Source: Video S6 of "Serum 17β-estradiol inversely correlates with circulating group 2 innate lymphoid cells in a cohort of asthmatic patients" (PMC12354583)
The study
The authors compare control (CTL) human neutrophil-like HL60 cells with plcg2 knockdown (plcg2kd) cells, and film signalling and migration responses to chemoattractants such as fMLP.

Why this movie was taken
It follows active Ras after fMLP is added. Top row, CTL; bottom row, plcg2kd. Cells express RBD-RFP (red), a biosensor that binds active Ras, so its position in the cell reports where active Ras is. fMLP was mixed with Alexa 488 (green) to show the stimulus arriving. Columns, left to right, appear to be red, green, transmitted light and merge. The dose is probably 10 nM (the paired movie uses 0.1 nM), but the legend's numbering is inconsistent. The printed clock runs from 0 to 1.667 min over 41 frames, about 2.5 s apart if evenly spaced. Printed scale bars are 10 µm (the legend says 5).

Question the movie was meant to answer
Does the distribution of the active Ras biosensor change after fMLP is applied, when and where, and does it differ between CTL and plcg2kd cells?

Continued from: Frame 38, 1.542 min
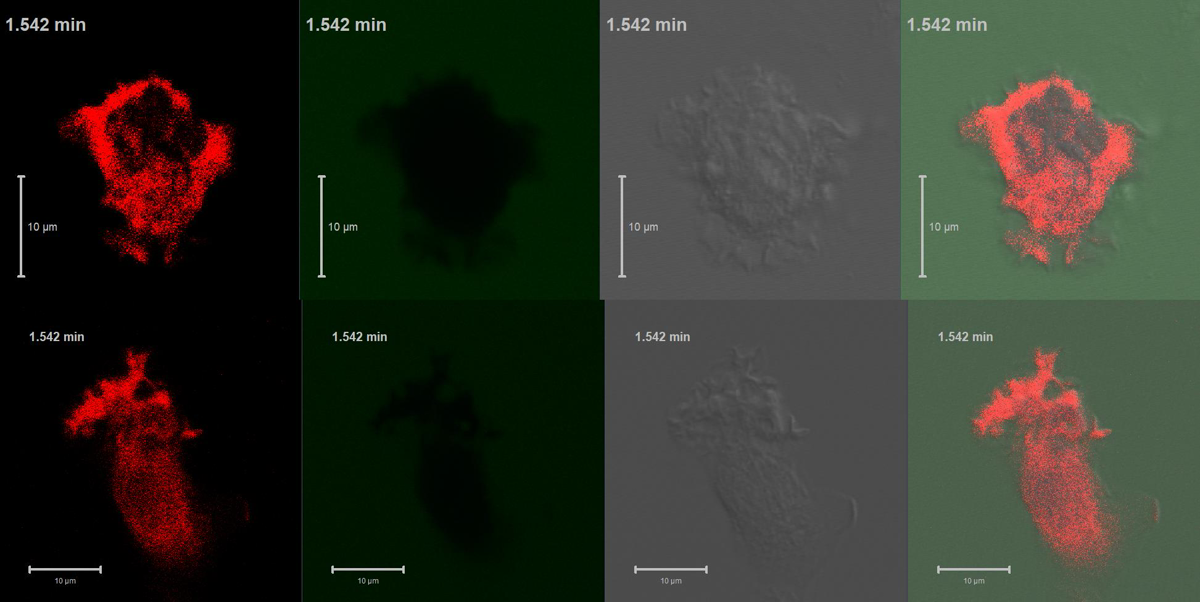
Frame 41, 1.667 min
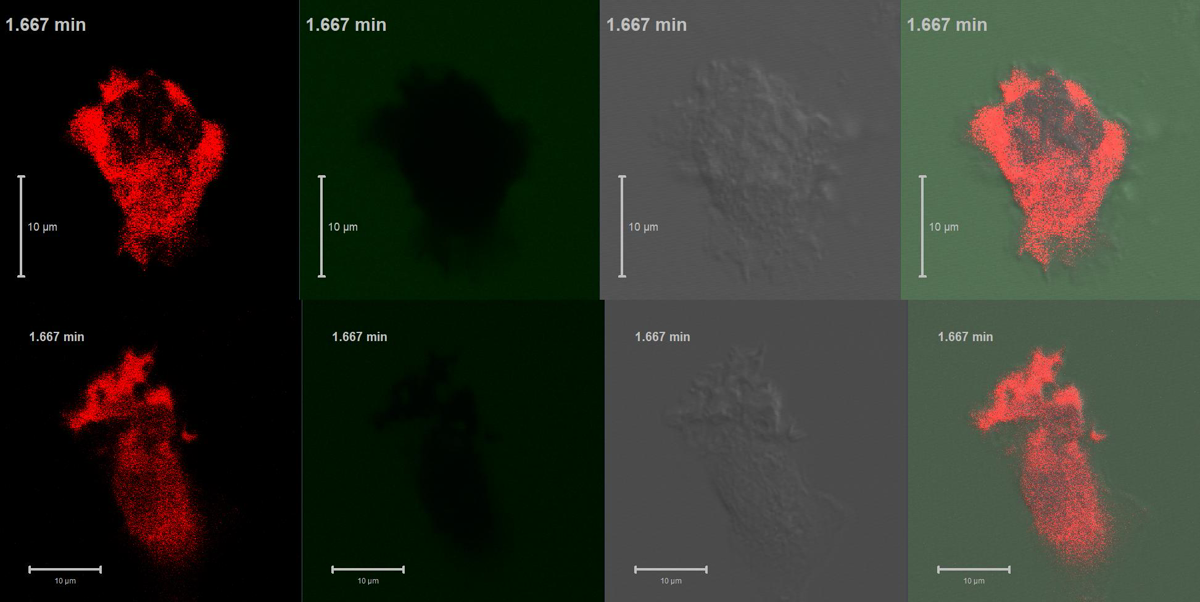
Both cells still hold RBD-RFP at their edges when the movie ends, about 97 seconds after fMLP arrived, so neither Ras response has clearly shut off. The CTL cell's biosensor dims everywhere at 1.583 min and recovers by the next frame. Alexa 488 in the medium dips with it, so this is a focus or detection change rather than a Ras pulse. One margin then breaks into patches, while both flanks stay strong and the patches at the far end merge into a tapering process. The edge ends at about 1.4 times the interior, above its pre-stimulus level but well below its peak. Ras-GTP may be partly adapted and confining to several edge zones, though focal height remains a competing cause.

The plcg2kd cell keeps biosensor in its dye-excluding broad-end folds at about twice the interior, with diffuse signal behind. A small pocket between folds opens sideways, and the opposite point loses its visible link to the body, so the front is still remodelling. The thin sheet at the narrow end narrows and draws back, carrying only a trace of biosensor in this section.

This pair therefore suggests that depleting PLCγ2 spares Ras activation and allows sustained activity in protrusions. Whether it prolongs the response cannot be settled from one cell each, without a volume marker.

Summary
FMLP binds Gi-coupled receptors, and in neutrophils generally this loads Ras with GTP; RBD-RFP then gathers where active Ras sits. At 0.000 min both cells hold the biosensor mainly through the body. Alexa 488 arrives at 0.042 min and soon surrounds both. By 0.292 min, about 15 s later, RBD-RFP outlines both cells while their interiors dim, consistent with Ras activation around much of the membrane.

The plcg2kd cell first ruffles at both ends. By 0.708 min its broad end carries branched, biosensor-rich folds while its body loses its outline. These folds merge, reopen and curl, but the broad end stays enriched to 1.667 min. Ras–PI3K–actin feedback may sustain this. The narrow end fades mainly because it leaves the optical section; transmitted light still shows it spread, with a thin sheet pushing out from about 1.458 min.

The CTL cell's edge rises to about 2.6 times its interior near 0.625 min, then falls to 1.4 times by 0.917 min as biosensor returns inside, while the section shrinks only modestly. Large focus changes follow, but edge signal remains in several zones at 1.667 min.

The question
Partly answered. RBD-RFP does redistribute after fMLP: compare 0.000 with 0.292 min, when both cells show an edge signal. In the plcg2kd cell, enrichment then moves to broad-end folds (0.708 min) and persists (1.333, 1.667 min). The CTL response peaks and partly declines by 0.917 min, yet edge signal remains at 1.667 min, so neither clearly shuts off. This contrast is in the direction expected if PLCγ2 helps Ras adapt: HL60 cells normally give a transient Ras response followed by actin-dependent reactivation, and losing the calcium-promoted GAP CAPRI makes it non-adapting (PMC9630474). One cell per condition cannot establish it. Losing PLCγ2 does not visibly prevent Ras activation or its localisation to protrusions. Whether the response is stronger or longer is unresolved: CTL signal is near saturation only at the start, but focus changes, tracer brightness differs between rows, and no volume marker separates Ras binding from thick, folded cytoplasm.

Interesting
First, the plcg2kd cell ruffles at both ends by 0.292 min and then shows its strongest folds at one, yet a thin sheet still advances from the other near 1.5 min, with a faint strip of biosensor. Two fronts may coexist in this cell. Confidence is high for the sheet and low for its Ras state, because it lies mostly outside the section; volumetric imaging of both genotypes under uniform stimulus would test it.

Second, its Ras-rich folds persist although surrounding Alexa 488 falls steadily from about 0.4 min to a sixth of its peak by 1.667 min. Feedback may outlast a falling stimulus, but bleaching or focus could dim the dye and receptors could stay occupied. Confidence is low; fMLP washout with PI3K or actin inhibitors, plus a bleaching control, would test it.

Third, a flank fold encloses dye-filled medium near 1.333 min, then reopens. It may be an abortive macropinocytic cup or simply a curled ruffle. Confidence is high that the pocket is extracellular and low that it is a cup; fast volumetric imaging of RBD, PIP3 and dextran uptake in both genotypes would distinguish them.

